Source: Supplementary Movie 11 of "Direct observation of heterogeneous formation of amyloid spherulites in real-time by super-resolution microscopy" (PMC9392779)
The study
The authors use purified human insulin in vitro, with no cells, as a model of amyloid aggregation. They film individual aggregates on a glass surface with a single-molecule localization method, in which fluorescently labelled insulin is located as it binds and then bleaches, and they measure growth from these positions.

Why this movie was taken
It is a control for the surface used in the imaging experiments, positively charged poly-L-lysine. Insulin hexamers labelled with the dye Atto 655 were added to this surface and watched by total internal reflection fluorescence (TIRF) microscopy, which images only the layer next to the glass. Atto 655 was chosen because it is highly stable, so the same hexamers can be followed for a long time. Single panel; red shows Atto 655 fluorescence. The file has 1000 frames. No clock is printed, and the frame interval for this movie is not stated. Scale bar 10 µm.

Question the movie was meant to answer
What is the mobility of labelled insulin hexamers on the poly-L-lysine surface over time?

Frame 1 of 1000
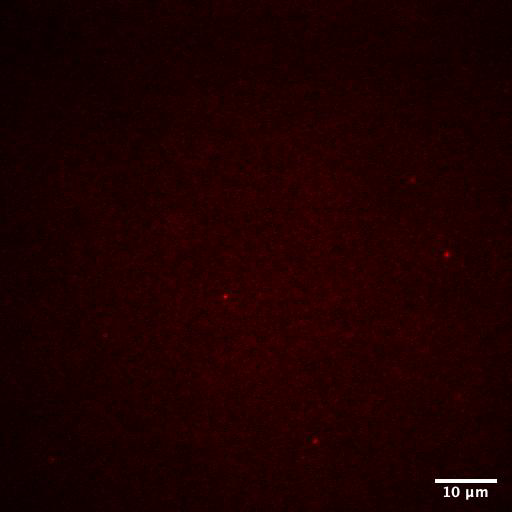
Insulin, a small two-chain hormone, is stored as hexamers, typically three dimers held together by zinc. In other work, hexamers must dissociate before monomers can partly unfold and join an amyloid (PMC3221682). Here hexamers carrying Atto 655 meet glass coated with poly-L-lysine, whose protonated side chains attract negatively charged protein. Near neutral pH, as in related Atto 655 insulin work at pH 7.3 (PMC9932072), insulin is net negative and should adsorb; in the acidic solutions often used to drive aggregation it is positive, and attraction would be weaker or absent. The buffer here is not given, so the strength of binding is open. The test is whether hexamers that reach the surface stay put, slide along it or leave, because growth measured from molecular positions would be blurred if bound insulin wandered.

At the start, few hexamers are held at the surface: about half a dozen isolated, compact spots lie 13 µm or more from one another, with no fibril resolved. Three are clearly brighter: the brightest, one mid-field and a third. A fourth, fainter one lies 13 µm from the brightest. A hexamer is only about 5 nm across, so spots 0.7–1 µm wide must be optical and image blur, possibly with some defocus or small clusters. Brightness differences probably reflect dye number, clustering or depth in the evanescent field. The faint haze may include hexamers diffusing too fast to resolve, or simply background. One frame cannot show mobility.

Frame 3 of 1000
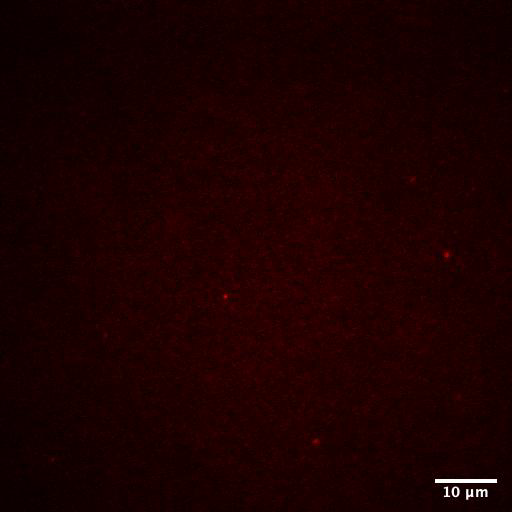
The hexamers stay bound to the poly-L-lysine over this very short step. All three bright ones, along with the fainter ones, sit where they were to within about 0.15 µm, and none has visibly left or arrived. That already argues for attachment: a free hexamer diffuses at roughly 100 µm²/s in water, so even in 10 ms it would typically travel a micrometre or more and smear into the haze. Several contacts between the protein and the polymer chains probably hold each one, though the frames cannot separate electrostatic from other adsorption.

The hexamers and the haze dim together: the haze loses about 7% and the bright ones about 5–15%. A loss shared by bound molecules and background fits settling illumination or general bleaching better than detachment, which would remove whole spots one at a time. The faint hexamer 20 µm from the mid-field one dims with the rest but is still present. Because roughly half the frames are repeats, this may be only one real time step. It rules out fast sliding but not slow creep or later release.

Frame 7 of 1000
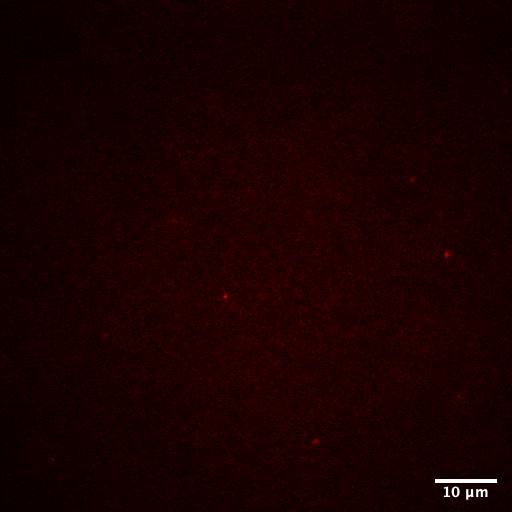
The insulin hexamers remain held in place on the poly-L-lysine. All three bright ones and the fainter ones around them keep their positions to within about 0.1–0.15 µm, with no clear arrival and no loss. Staying put over several frames makes a brief touch-and-release less likely for these molecules and fits binding through several contacts at once, so that breaking one contact does not free the protein. The movie cannot show those contacts directly.

The shared dimming continues: the haze is now about 14% below its starting level, and the brightest and mid-field hexamers have fallen by a similar fraction. Since every hexamer is still at its site, the fall probably reflects settling illumination or early bleaching across the whole field, not release. The faint hexamer 20 µm from the mid-field one stays visible throughout.

This is still a very short stretch of the movie. Without a frame interval, the lack of movement cannot be turned into a diffusion coefficient, and slow creep or rare release remains possible.

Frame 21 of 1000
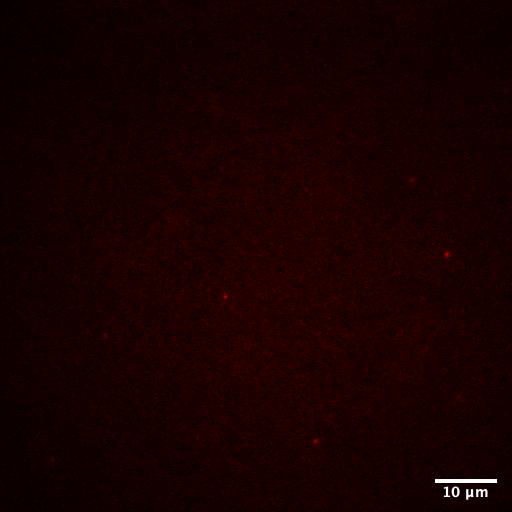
The hexamers have not visibly moved, and this longer stretch, about seven new time steps, tightens the case for immobile binding. A molecule sliding at random would spread further from its start as time passed, yet the three bright ones still sit within about 0.1 µm of their earlier positions, with no growing offset. Any lateral motion must therefore be too slow to build up here, or confined to a region smaller than the blur, such as wobble on a flexible poly-L-lysine chain.

The shared dimming is now levelling off, with the haze about a fifth below its starting level. A loss that stops while every hexamer stays in place argues against continuing release; settling illumination or early bleaching remains the likelier cause. The fainter hexamers keep their sites, including the ones 20 µm from the mid-field hexamer and 23 µm from the brightest. No clear new hexamer has landed either, so binding and unbinding both look rare over this interval, though events among molecules too dim to detect would be missed.

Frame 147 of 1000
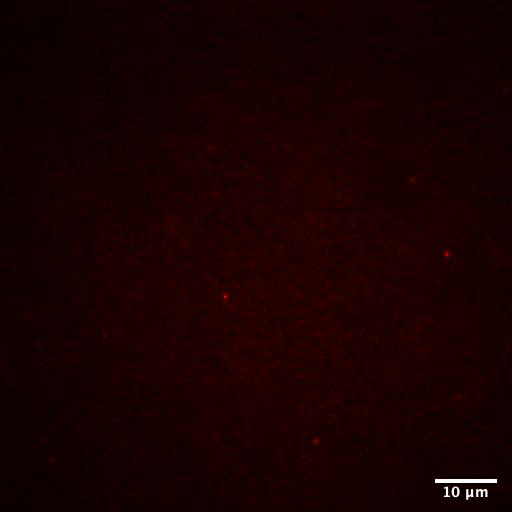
The hexamers stay anchored over a stretch about nine times longer than the last, some sixty new time steps. A random slide would have spread about three times further than before, yet the three bright hexamers remain within about 0.05 µm of their earlier sites on average, and the fourth one within about 0.1 µm. Any free sliding must therefore be extremely slow per frame, while wobble within the blur remains possible.

The bright hexamers keep roughly constant Atto 655 signal, and none disappears, so neither bleaching nor release has clearly removed one. This makes it less likely that each spot is a sticky site visited by successive molecules, though a swap faster than a frame cannot be excluded.

One brief event stands out near frame 113: a flash brighter than any bound hexamer appears between the mid-field, brightest and third hexamers and is gone at the next time step, leaving nothing behind. It could be an insulin cluster touching the surface and leaving at once, but a single frame with an uneven shape fits a detector hit just as well. No lasting arrival is visible. A fixed fluorescent impurity would look like these steady spots, so identifying them as hexamers rests on the labelling.

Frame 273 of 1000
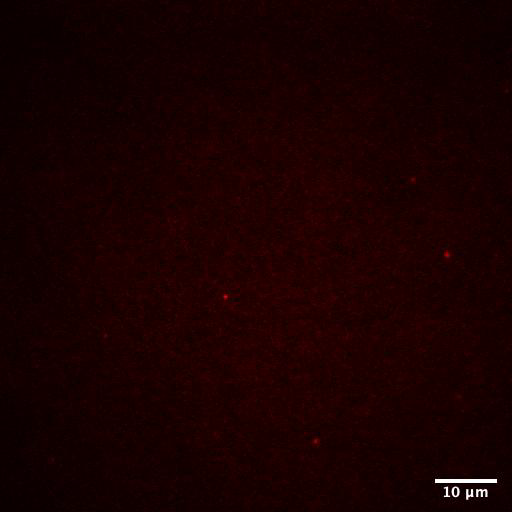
The hexamers remain fixed to the poly-L-lysine through another sixty or so new time steps. The three bright ones and the fourth stay within about 0.1 µm of their sites, and any offset that small is within position error or slight stage drift, so it is not evidence of sliding.

Persistence now says something about release. None of these four is missing in any frame since the start, roughly 140 time steps each. If each site holds the same molecule throughout, release is probably below about 0.5% per time step, though without the frame interval this cannot become a rate in seconds. Their Atto 655 signal also persists, and the mid-field hexamer is about 15% brighter from around frame 210 than it was before. Smaller rises in its neighbours suggest focus or illumination as part of the cause; dye photophysics could add the rest.

Two more flashes appear together near frame 213 and are gone one time step later. Two at once, both small and sharp, look more like detector hits than two hexamers landing and leaving in step. The dimmest hexamers stay at their own sites. No lasting new arrival is seen, perhaps because few hexamers remain in solution.

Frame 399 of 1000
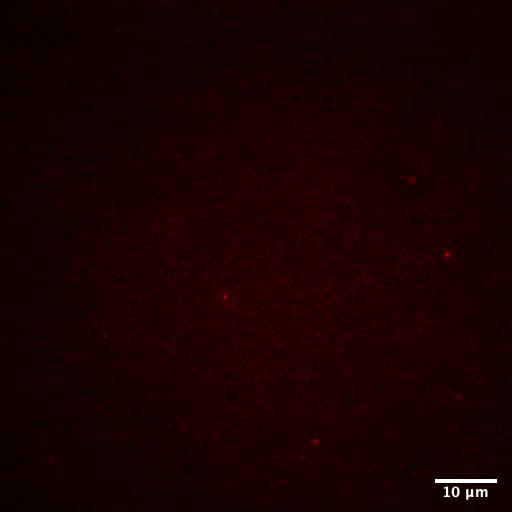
The hexamers show no visible sliding or release over another sixty or so time steps. The three bright ones and the fourth stay within about 0.1 µm of their sites. With none of the four lost over roughly 200 steps, the release limit tightens slightly, to about 0.4% per step, if each site keeps the same molecule.

The lasting Atto 655 signal also bears weakly on whether the hexamers stay whole. In related work, labelled insulin on a passivated surface changes brightness in discrete steps as subunits join and leave (PMC9932072). Here the mid-field hexamer dims by roughly a quarter from its recent peak, gradually over about fifty time steps, while its three neighbours lose only about 2–6% and the haze brightens slightly. Lower illumination cannot be the whole cause, therefore. Loss of one dye or subunit, reorientation of the dye or a local focus change are all possible, but the slope shows no clean step that would single out shedding. With only one or a few dyes per hexamer, loss of unlabelled subunits would be invisible.

The faint hexamer 20 µm from the mid-field one reads low in this frame but keeps its average brightness, so this is noise and not loss.

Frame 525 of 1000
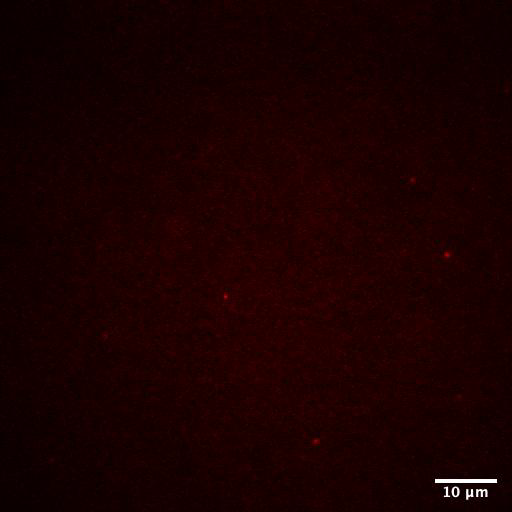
The hexamers stay locked to the poly-L-lysine through another sixty or so time steps. The three bright ones and the fourth keep their sites to within about 0.1 µm, and none is lost. Over roughly 260 steps this lowers the release limit to about 0.3% per step, under the same assumption of one molecule per site.

The mid-field hexamer has stopped dimming and regained about 7%. A partial recovery weakens permanent bleaching or subunit loss as its cause and favours focus, dye orientation or flicker. The faint hexamer 20 µm away has been present all along, so its apparent fading was noise, with no need for a second molecule landing on the same spot. A very faint spot at the field edge grows clearer from about frame 450, but a trace of it was there from early on, so it is not a clear arrival.

If hexamers bind this way in the growth experiments, sliding along bare surface would probably contribute little to feeding an aggregate, leaving delivery from solution more likely. This movie contains no resolved aggregate and cannot test that.

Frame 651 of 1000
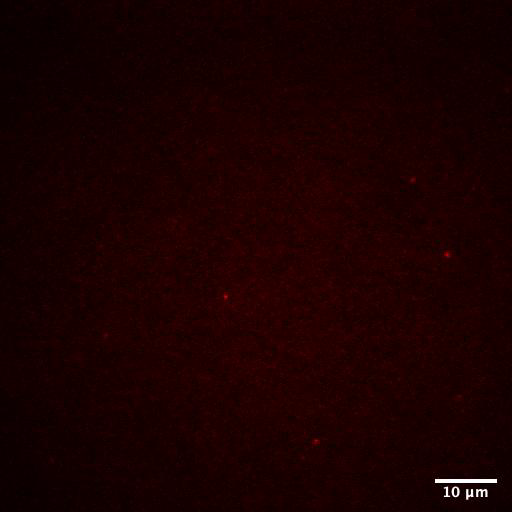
The hexamers remain immobilised on the poly-L-lysine, with no clear sliding, release or lasting arrival over another sixty or so time steps. The three bright ones and the fourth still sit within about 0.1 µm of their sites. If they were diffusing freely along the surface, staying this close over roughly 325 steps would put the diffusion coefficient at about 10⁻⁵ µm² per step or less. For an assumed step of 0.1 s, that would be around a million times slower than a hexamer in water. Confined wobble would escape this limit.

The release limit eases down to roughly 0.2% per step, if each site keeps the same molecule. A small shared offset is building up: the hexamers have all shifted the same way by about 0.02–0.08 µm since early in the movie, which is what stage drift would do and independent sliding would not. The faint hexamer 23 µm from the brightest is the exception, averaging about 0.2 µm from its start. It is so dim that background and compression can pull its position, so creep of this one molecule is possible but not shown.

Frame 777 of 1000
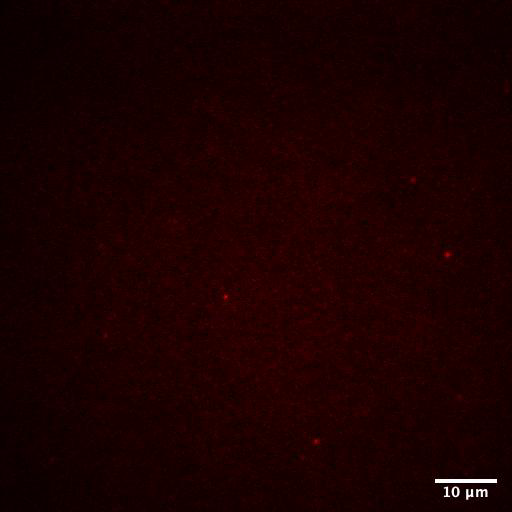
The hexamers still hold their places on the poly-L-lysine, with no clear release or lasting arrival over roughly sixty more time steps. The three bright ones and the fourth remain within about 0.1 µm of their sites, and the release limit stays near 0.2% per step. The shared drift has grown a little, to about 0.1 µm for the brightest. The distances between the hexamers, 13–45 µm, are unaffected by a shift of the whole stage and stay constant to within about 0.07 µm, so they support true immobility. The faint hexamer 23 µm from the brightest has not moved further, which weakens continuing creep.

Three of the four brighten by about 10–15% and the mid-field one by about 6%, while the haze gains only 2%. The brightest broadens slightly over the second half of the movie as the fourth narrows, so a slow change of focus across the field is a likely part of the cause and binding of more insulin is not needed.

Molecules pinned this far apart would be unlikely to meet by wandering across the surface, so clustering by surface encounters should be rare at this sparse coverage. A very dim spot about 3 µm from the third bright hexamer persists, but is too faint for its separation to test this. Crowded surfaces, or insulin already in an aggregate, are not tested here.

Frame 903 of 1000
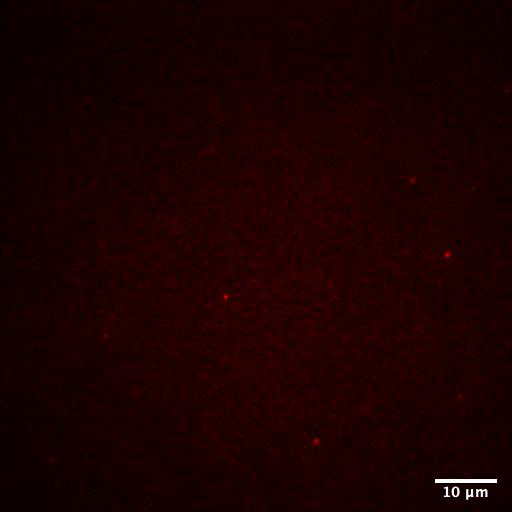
The hexamers stay fixed to the poly-L-lysine, with no visible sliding, release or lasting arrival over another sixty or so time steps. The three bright ones and the fourth keep their sites to within about 0.1 µm, and the small shared drift has stopped growing. Their Atto 655 signal peaks around frame 850 and then eases back together, again fitting a slow focus or illumination change better than events at single molecules. Over about 450 steps, the release limit edges just below 0.2% per step, if each site keeps one molecule.

That limit applies to hexamers already bound when the movie begins. This selection favours the tightest binders. A weaker molecule as bright as the fourth hexamer that held still for one time step should have been seen, and none is in this interval; dimmer ones, or ones that leave well within a frame, could still exist unseen.

The very dim spot beside the third bright hexamer is hardly separable from the haze in this single frame, but on average it keeps its recent brightness, so flicker or noise explains the gap and release is not needed.

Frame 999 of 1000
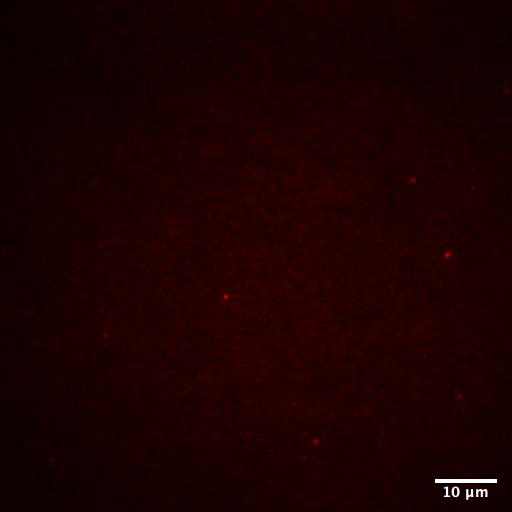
The hexamers end the movie where they began, held on the poly-L-lysine with no visible sliding, release or lasting arrival. The three bright ones and the fourth stay within about 0.1 µm of their sites after roughly 500 time steps, and none is missing from any of them, so the release limit settles near 0.15% per step, if each site keeps one molecule. Two fainter ones, 20 µm from the mid-field hexamer and 23 µm from the brightest, can also be detected at every step; counting them lowers the limit to about 0.1%. The third bright hexamer looks dimmer in this last frame, but its Atto 655 signal has wavered similarly in between, and its average has eased down with the brightest one's, so this is not a clear bleaching or subunit-loss step.

The simplest reading is lasting adsorption, probably through several contacts per hexamer. For growth measurements, wandering of bound hexamers should add little position error, at least under these conditions; at strongly acidic pH, where insulin is positive, binding could differ. The control follows only a few survivors bound from the start, and without a frame interval it cannot give lifetimes in seconds. It also leaves open how insulin moves within, or joins, an aggregate.

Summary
Insulin hexamers stay anchored on poly-L-lysine throughout this movie. The coating's positive side chains probably hold each one through several contacts, so breaking one does not free it; this is inferred, since buffer pH and salt are not given. At frame 1, about half a dozen sparse hexamers are bound, three clearly brighter. These three, a fourth 13 µm from the brightest and two fainter ones are present in every one of roughly 500 distinct time steps. Distances among the four brightest stay constant to within about 0.07 µm. All four drift together by about 0.05–0.1 µm, mostly in the second half, which fits stage drift better than sliding. Over about the first 20 frames hexamers and haze dim together, the haze by a fifth, probably from settling illumination or early bleaching; the haze then slowly regains about 14%. The mid-field hexamer dims by a quarter between about frames 280 and 390 and later recovers. Only one-step flashes, at frames 113 and 213, interrupt this; they leave nothing behind and may be detector hits. No aggregate is resolved. Elapsed time in seconds is unknown.

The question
The labelled hexamers that can be followed are effectively immobile on poly-L-lysine. From frame 1 to 999 the four brightest keep their sites to within about 0.1 µm, including the shared drift. One faint hexamer, 23 µm from the brightest, averages about 0.2 µm from its start after frame 651, at the limit of what its dim signal allows. The movie answers clearly for lateral movement of the brighter hexamers above roughly 0.1 µm. It answers only partly for mobility in general. Without a frame interval, no diffusion coefficient or lifetime in seconds follows; release is below about 0.15% per step from the four brightest, or 0.1% from six, if each site keeps one molecule. Hexamers that bind and leave within a frame, or are too dim, would be missed, and the sample is small.

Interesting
1. Adsorption appears nearly irreversible. This could mean multivalent binding, perhaps with partial unfolding on the surface. I am fairly sure of the persistence, unsure of the mechanism. Insulin is positive at strongly acidic pH, so binding there need not match. Varying salt and pH, and including a no-insulin control to exclude fixed fluorescent impurities, would test it.

2. The spots differ in brightness and also waver slowly. In related work, Atto 655 insulin on a passivated surface changes brightness in steps as subunits join and leave (PMC9932072); no such clean steps are seen here. The third bright hexamer and the fourth gain about 40–60% between about frames 21 and 850, while spot widths change in opposite senses across the field, so focus probably contributes. Bright spots could carry more dyes or be small clusters. I am confident of the differences, not their cause. Locked focus and counting bleaching steps, alongside singly labelled monomers, would separate these.

3. Clear lasting arrivals are lacking. Very faint spots near the third bright hexamer, beyond the fourth and at the field edge become clearer late, but averaging shows each weakly present from the start, so they are not clear arrivals. The flashes at 113 and 213 could be brief touches (low confidence). Few arrivals could mean depleted solution or few binding sites. Adding hexamers in a second colour mid-movie would distinguish these.

